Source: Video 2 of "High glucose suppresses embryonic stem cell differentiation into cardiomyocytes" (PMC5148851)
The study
The authors gradually adapt a mouse embryonic stem cell line, E14, to 5 mM glucose (called GR-E14), then differentiate it towards cardiomyocytes in 5 mM (low) or 25 mM (high) glucose. Embryoid bodies form for 3 days in hanging drops and 2 days in suspension, then attach to gelatin-coated plates for further culture.

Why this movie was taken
It is the high-glucose (25 mM) member of a pair, used to look at the contraction frequency of the differentiated cultures; Video 1 is the low-glucose member. It appears to be a single-panel transmitted-light view with no fluorescent marker; colour and brightness are not a reporter. The text cites it with counts at day 10 of differentiation, but the day of this recording is not stated for certain. The cells are most likely GR-E14; the caption does not name the line. No clock or scale bar is visible, and frame interval and magnification are not given. The file has 335 frames, of which about 69 are distinct, so many are repeats.

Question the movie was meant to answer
Does any part of the culture contract in high glucose, and if so where, how often and how regularly?

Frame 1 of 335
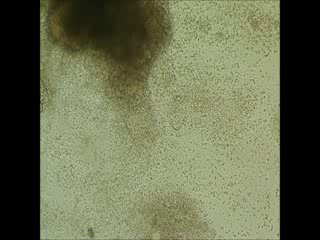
The culture is an attached embryoid body whose cells, probably GR-E14 derivatives, have spread over gelatin after the hanging-drop and suspension stages. The dense mass is most likely its core, where cells are stacked too deep for light to pass. A tapering tongue of multilayered tissue runs from it into a thinner outgrowth, which thickens again into a separate mound farther out and breaks up into scattered cells or debris elsewhere.

In embryoid bodies generally, some mesoderm becomes cardiomyocytes, usually in patches at the core's edge or in nearby thick outgrowth. Their pacemaker-like activity comes from membrane currents and calcium cycling in the sarcoplasmic reticulum. Each action potential raises cytosolic calcium, which lets myosin pull on actin in the sarcomeres, and gap junctions spread the excitation so that a patch shortens together, tugging passive neighbours along.

The experiment asks whether 25 mM glucose leaves such a working patch, and how often and regularly it beats. For now the tissue is well attached and widely spread, but nothing in its form identifies muscle, and one still frame cannot tell rest from contraction. A beat would appear as brief, repeated, recoiling displacement; the core margin and tongue are the places to watch.

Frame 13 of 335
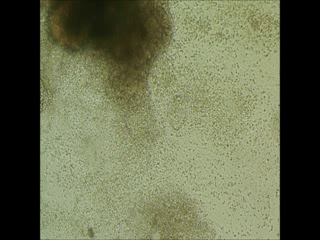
The embryoid body shows no resolvable contraction over this short interval. The core margin, the edge of the tissue tongue and the distant mound keep their positions, and no part shortens and recoils. The finer grain now visible in the core and tongue comes from the video's compression settling, so it should not be read as cells tightening.

This stillness fits several states. A cardiomyocyte patch could be between beats, with cytosolic calcium low and its pacemaker cells still drifting toward threshold. Contraction could also be too weak to move the surrounding passive tissue, hidden in the opaque core, or absent here. In the low-glucose companion movie, patches that clearly beat rest for about 30 file frames or more between twitches, so a dozen quiet frames is no more than an ordinary diastolic pause could give. It therefore cannot show whether cells in 25 mM glucose have failed to form beating muscle, but it does provide a resting outline against which a later pull can be judged.

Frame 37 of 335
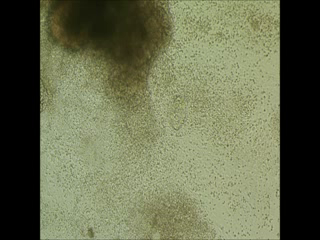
The embryoid body still shows no resolvable beat: the core margin, the tongue and the distant mound hold their resting outline, with no pull and recoil. The cells of the thin outgrowth beside the tongue also keep their spacing. They would act as passive strain markers if a neighbouring muscle patch were tugging on the sheet, so no force large enough to be seen is reaching them at the sampled moments.

A small oval structure lies in this outgrowth, possibly a fluid-filled cyst, a fold in the sheet or a compact cluster of cells. Its pointed lower tip and faint walls stay in place, and it changes no more than the tissue around it, so it too is mechanically at rest.

The longer stillness slightly weakens the idea of a strong, rapid rhythm at the visible margins. It still leaves room for slow or intermittent pacemaking, or weak contraction buried in the core.

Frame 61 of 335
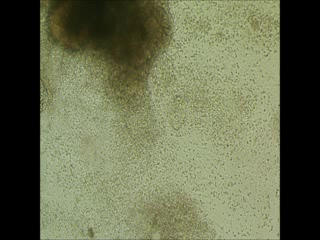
The embryoid body remains mechanically quiet. The core margin, tongue and distant mound hold their outlines, and recognisable cells in the outgrowth beside the core keep their positions relative to one another. The oval structure's walls and lower tip also stay where they were, so nothing is yet pulling on it.

Repeated stillness makes a strong, frequent beat along the exposed edge less likely, since gap-junction-coupled cardiomyocytes there would probably drag the attached sheet with them. It does not reveal why. Cardiomyocytes may be few or absent, present but firing rarely, or electrically active with too little sarcomere force to shift the tissue, and movement alone cannot separate these. Nor can this movie by itself assign the quiet to 25 mM glucose, because many individual embryoid bodies fail to beat in ordinary differentiations too.

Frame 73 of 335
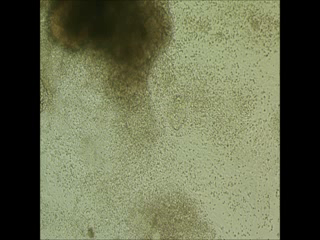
The embryoid body stays mechanically quiet, and no contraction can be resolved. At the neck, where the core narrows into the tongue, a shortening muscle patch would be expected to draw the concave margin inward and then release it. Instead the margin keeps its curve, and single cells in the outgrowth beside it hold their distances from the edge and from the lower tip of the oval structure.

The neck is a useful place to look because its tissue is thinner than the core and probably connected to it, so a strong contraction within the core might be transmitted there. Its stillness argues against a large, coordinated pull so far. It does not exclude a patch that fires with long pauses between beats, or weak, local shortening of cardiomyocytes deep in the core that the surrounding non-muscle tissue absorbs.

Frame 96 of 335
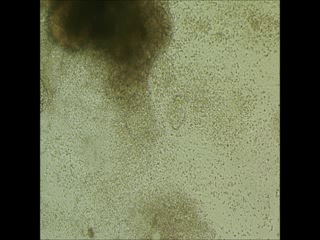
A small patch at the oval structure beside the tongue now starts to contract, breaking the stillness that has lasted since the first frame. Nothing moves until frame 91. By frame 93 the oval's lower tip and outer wall have been pulled toward the neck, and the pull is still growing at frame 96, when the tip has shifted by between 1 and 2% of the oval's length. Its outline sharpens at the same time, probably because the shortening tissue tilts or tightens the wall.

The direction of movement points to muscle. Cells between the oval and the neck move slightly the other way, toward the oval, so tissue converges from both sides on a focus near the oval's tongue-facing wall. A drift of the view would carry all cells together and a focus change would not draw opposite sides inward, while here the tongue and mound stay at rest and the neck barely shifts.

A sudden onset after a long rest fits an action potential that opens calcium channels, releases calcium from the sarcoplasmic reticulum and lets sarcomeres shorten. The contracting cells are therefore probably cardiomyocytes, though no marker identifies them. Recoil has not begun, so whether this is a twitch that relaxes is still to be seen.

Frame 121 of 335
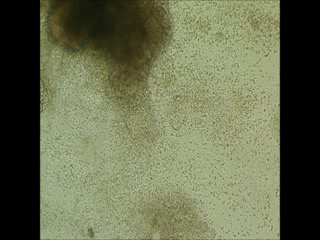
The patch at the oval structure completes its first beat. It holds its full contraction from about frame 97 to 103, with the lower tip drawn in by about 2% of the oval's length, then lets go. The tip and outer wall travel back along the path of the pull, are about halfway home near frame 109, and lie almost at their resting place by frame 121. The cells on the neck side and in the outgrowth beyond the oval, which had been drawn in by about a third as much, return too. This reversal is the recoil that separates a twitch from a lasting distortion.

Shortening took only a handful of frames and release took about three times as long. That order fits cardiac muscle, where calcium is released quickly and removed more slowly by the SERCA pump and the sodium-calcium exchanger, after which the stretched surroundings pull the tissue back.

The movement fades within about one oval's width, and the core, tongue and mound do not join in. So this is a small, isolated patch in the outgrowth and not a coordinated contraction of the embryoid body.

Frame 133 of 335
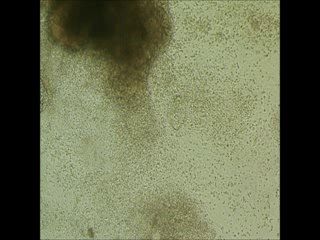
The patch at the oval structure is back at rest after its beat. Both ends of the oval and its side walls stay in place, its lower tip lies almost where it was before the stroke, and cells around it have regained their spacing. The neck, core edge and distant mound stay put, as they did during the beat.

In pacemaking cardiomyocytes this rest is the time when membrane currents and calcium cycling in the sarcoplasmic reticulum bring the membrane slowly back toward threshold. How long it lasts sets the beating frequency. In one study of human embryonic stem cell-derived cardiomyocytes, clusters beat every 0.75 to 3.9 seconds and isolated cells every 0.44 to 7.2 seconds (PMC8178324), so pauses vary widely. One beat gives no frequency here, and the movie cannot yet say whether the patch is slow or has fired only by chance.

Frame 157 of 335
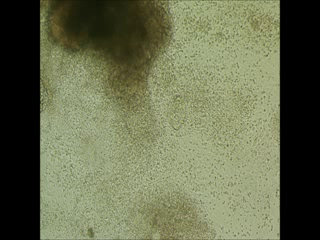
The patch at the oval structure stays at rest, with its lower tip and walls in place, and the neck, core margin and distant mound are quiet too. By the end of this interval about 65 frames have passed since the first stroke began, roughly twice as long as the whole contraction and relaxation took. The quiet after that beat is therefore longer than slow relaxation needs, and suggests the patch is waiting on its trigger and not still recovering mechanically.

The outgrowth cells show no crawling or rearrangement. In other spreading cultures, migration becomes obvious over tens of minutes to hours, so the movie so far probably covers only a short time, which would suit a recording made to count beats. The long gap could mean slow pacemaking, firing in bursts separated by pauses, or a single spontaneous discharge; only another beat would show which.

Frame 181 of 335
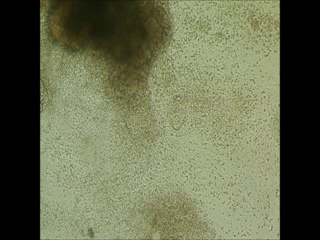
The patch at the oval structure remains silent past the midpoint of the file, nearly 90 frames after its first stroke began. Its lower tip and walls hold their resting place, the neck margin keeps its curve, and the distant mound's edge stays put, so there is no sign of a second, independently paced patch there.

The long pause shows that the contracting tissue is not beating rapidly, even though its single beat showed that its contractile machinery can develop enough force to move its neighbours. The limit therefore probably lies in how often the cells are triggered: few pacemaker-like cells, a slow pacemaker current, or calcium cycling that seldom reaches threshold. A calcium or voltage signal would separate these, because it would show whether excitation occurs without visible shortening, and this unlabelled view lacks one.

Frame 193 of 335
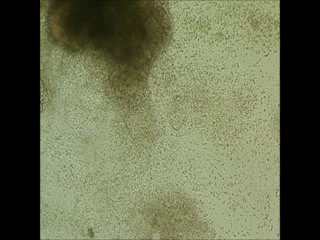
The patch at the oval structure stays at rest, and no pull and recoil appears at the neck, the core margin or the distant mound. In the sparse outgrowth between the oval structure and the mound, individual cells keep their places relative to each other, to the oval's lower tip and to the mound's edge, so neither the patch nor the thick regions are tugging on the sheet between them.

That check has limits. Cells spread on gelatin usually grip it through integrin-based adhesions, and where they are scattered they have few neighbours to pass force along. The earlier beat showed this, since its pull died out within about one oval's width. The stillness of this outgrowth therefore argues against a large, far-reaching pull, but says little about weak shortening inside the mound or core. About 100 frames after its stroke began, the patch has still not fired again.

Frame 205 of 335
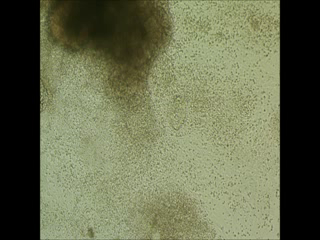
The embryoid body shows no contraction that can be resolved over this interval, including on the inner side of the tongue, where the core's underside grades into the thinner sheet. This angle is a useful place to check because a patch at the core's edge, a common site for beating muscle in other embryoid bodies, would probably draw core, tongue and sheet together and then let them spring apart. Here the core's lower edge and both flanks of the tongue keep their positions, and only the fine texture of the cells softens slightly by the end, with no movement to suggest shortening.

The stillness therefore extends to both sides of the neck, which makes a strong patch there less likely. It adds little about rare firing, weak sarcomeres or force absorbed within the opaque core, and nothing that isolates glucose as the cause.

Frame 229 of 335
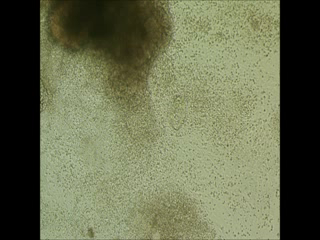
The embryoid body stays mechanically quiet, with no stroke and recoil where the core passes into the tongue. This junction can also reveal contraction toward or away from the viewer, which the outline alone could miss. Muscle keeps nearly the same volume as it shortens, so a contracting patch thickens, and thicker tissue would block more light and probably push the opaque zone farther down the tongue. Here the change from opaque to translucent tissue stays at about the same level and both flanks hold their place. Only the grain and tint of the core's underside flicker, as recompression would produce.

A strong vertical contraction at this junction therefore looks unlikely too. Deeper in the core, where almost no light passes, thickening would leave no trace, so hidden or infrequent beating remains possible.

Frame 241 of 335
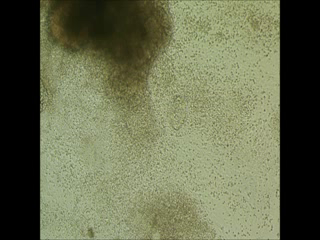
The embryoid body stays mechanically quiet, with no beat resolved. The tongue just below the core keeps its opacity, its flanks and the neck margin hold their places, and by the thickening argument in my last note no muscle there is shortening toward the viewer. The patch at the oval structure is also still at rest, with its lower tip where it was throughout the pause.

The rest position is informative. A patch that could not clear its calcium would stay partly shortened and keep its surroundings drawn in. This one lies almost exactly where it did before its beat, so calcium was probably returned to the sarcoplasmic reticulum or extruded well enough for full relaxation. The long silence is then more likely a failure to reach threshold than a lingering contracture. Rare, weak or deeply hidden beating elsewhere remains possible.

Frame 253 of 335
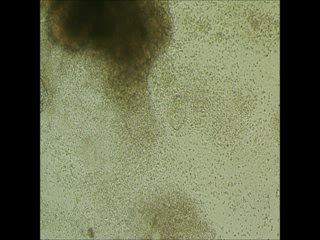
The embryoid body stays mechanically quiet, with no beat at the neck, the core's underside or the distant mound, and the patch at the oval structure keeps resting about 160 frames after its stroke began.

The pause now puts a limit on its rhythm. If the file plays at an ordinary video rate of 25 to 30 frames a second, which is not established, this is more than five seconds without a beat. That is longer than the 0.75 to 3.9 seconds between beats measured in clusters of human embryonic stem cell-derived cardiomyocytes, though within the range of up to 7.2 seconds for isolated cells (PMC8178324). The patch may therefore be paced by very few cells, or it may fire irregularly. Weak force or beating buried in the core remains possible elsewhere, but no other exposed tissue has shown a stroke.

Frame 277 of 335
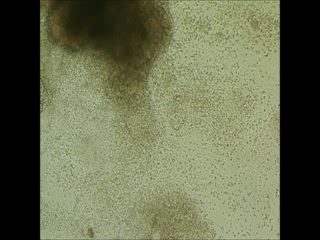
The embryoid body stays mechanically quiet, and the patch at the oval structure still waits, now about 185 frames after its first stroke began. The neck margin keeps its curve, the tongue's flanks and the oval's lower tip hold their places, and the core's underside keeps its opacity.

The patch's neighbours could help keep it silent. A small group of cardiomyocytes coupled by gap junctions to many non-muscle cells can lose to them some of the small current that carries a pacemaker cell toward threshold. But coupling does not always silence: in cultured rat heart cells, contact with myofibroblasts depolarised cardiomyocytes and made spontaneous activity more common (PMC4637154). Which effect dominates here is a guess, and a patch with too few pacemaker-like cells would look the same.

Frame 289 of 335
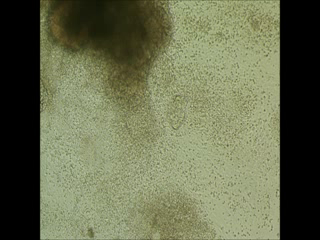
The patch at the oval structure contracts a second time. It is still at rest at frame 279; by frame 280 the oval's outer wall has begun to move, by 282 most of the pull is in place, and it reaches its full extent at about frame 289. The lower tip is again drawn toward the neck by about 2% of the oval's length. Cells on the neck side and in the outgrowth beyond the oval are pulled in from opposite directions, while the tongue and mound stay still. The walls sharpen as they did in the first beat.

The size, direction and focus of the pull match the first stroke closely, so the same small group of cells is probably recruited each time, as gap-junction-coupled cardiomyocytes would be. Repetition also makes a chance disturbance of the dish or focus very unlikely.

The two strokes began about 188 frames apart. The long silence was therefore a pause between beats, and the patch is a slow or intermittent pacemaker.

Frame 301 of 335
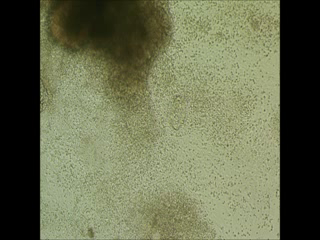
The patch at the oval structure relaxes from its second beat. It holds nearly full contraction to about frame 292, then its lower tip and outer wall move back along the path of the pull, about halfway by frame 296 to 298, and lie close to rest by frame 301. The cells on both sides, which had been drawn toward the oval, also return, and the neck and mound stay in place.

Recoil along the same path completes the cycle of a cardiac twitch: calcium is cleared from the cytosol, cross-bridges detach, and the stretched matrix and neighbouring cells pull the patch back. The beat spans about 20 frames from the first movement to near rest, and the whole pattern repeats the first beat.

A slight shift remains at the end, so relaxation may have a slow last phase. With a stroke and recoil seen twice at one place, muscle at or beneath the oval's wall is now the best reading. Whether the oval is itself contractile, or a cyst or fold pulled by cells next to it, cannot be decided from this view.

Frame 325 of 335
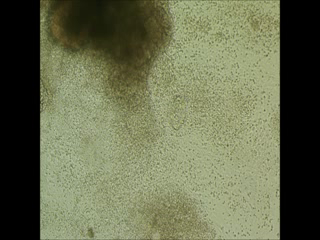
The patch at the oval structure settles fully back to rest, and no third beat begins. The slight shift left at frame 301 becomes smaller through this interval, as a slow last phase of relaxation would do, and its walls fade toward their resting look.

The rest of the culture takes no part. The cell-rich sheet linking the tongue's tip to the distant mound gives a better force check than scattered cells, because closely packed cells can probably pass tension to one another through cadherin junctions. Its cells hold their spacing, so neither end carries a strong patch.

The contraction record so far is two beats, both at the oval structure, starting about 188 frames apart. One interval cannot show whether the rhythm is regular. So cells cultured in 25 mM glucose can form working, relaxing contractile tissue, but in this field it is confined to one small site that fires seldom. One embryoid body cannot show that glucose is the cause; that needs beating counts across many, compared with low glucose.

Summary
An embryoid body beats when mesoderm-derived cardiomyocytes couple pacemaker firing to calcium release, sarcomere shortening and recoil, with gap junctions synchronising a patch that tugs its passive neighbours. Here an attached embryoid body, probably GR-E14, has a deep opaque core, a multilayered tongue, a spread outgrowth and a separate mound.

One small patch beats, at an oval structure in the outgrowth beside the tongue. It rests from frame 1, contracts from about frame 92, is fully shortened from 97 to 103 and relaxes by about 121. It then pauses until frame 280, contracts again to a peak near 289 and relaxes by about 301. In both beats the lower tip is drawn toward the neck by about 2% of the oval's length, cells on both sides converge on a focus near the oval's tongue-facing wall, and the movement reverses along the same path. The pull dies out within about one oval's width. Tongue and mound stay still, and the core shows no stroke.

The contracting cells are probably cardiomyocytes, though nothing in this unlabelled view identifies them. Their contraction and relaxation work; what limits the beating is probably how seldom they are triggered.

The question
Yes, part of this culture contracts in high glucose, at the single site named above. It beats twice in 335 frames, with onsets about 188 frames apart, or about 6 to 7.5 seconds if the file plays at 25 to 30 frames a second, which is not established. A single interval cannot show regularity.

The low-glucose companion beats more often and at more sites. Two of its patches contract nearly in step every 40 to 44 frames, a third at intervals of about 45 to 79 frames, and a fourth contracts once in 227 frames. If both files play at the same rate, the high-glucose patch fires more than four times less often than the two fastest. These are single fields, perhaps chosen, so they do not prove that 25 mM glucose is responsible; that needs beating counts from many embryoid bodies in both conditions. Beating hidden in the opaque core remains possible.

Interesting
1. The oval structure may be a cluster of cardiomyocytes, or a cyst or fold pulled by muscle beside it. Its focus of convergence near one wall slightly favours muscle on that side. Confidence is low. Calcium imaging with a z-stack stained for cardiac troponin T, FOXA2 and CD31 would locate the muscle and identify the wall.

2. The long pause could mean few pacemaker-like cells or an electrical effect of coupled non-muscle neighbours, which in other cultures can also promote firing (PMC4637154). The beat returns at almost the same size, so the force seems intact and the trigger rare. Confidence is moderate. Pacing the patch electrically would test it: if it follows faster pacing, triggering is the limit.

3. The tongue and mound are joined by a cell-rich bridge. Two embryoid bodies may have attached and merged, or one may have sent out cells that piled up again. The link is clear but its origin is a guess. Time-lapse from plating, with differently labelled embryoid bodies, would separate these.

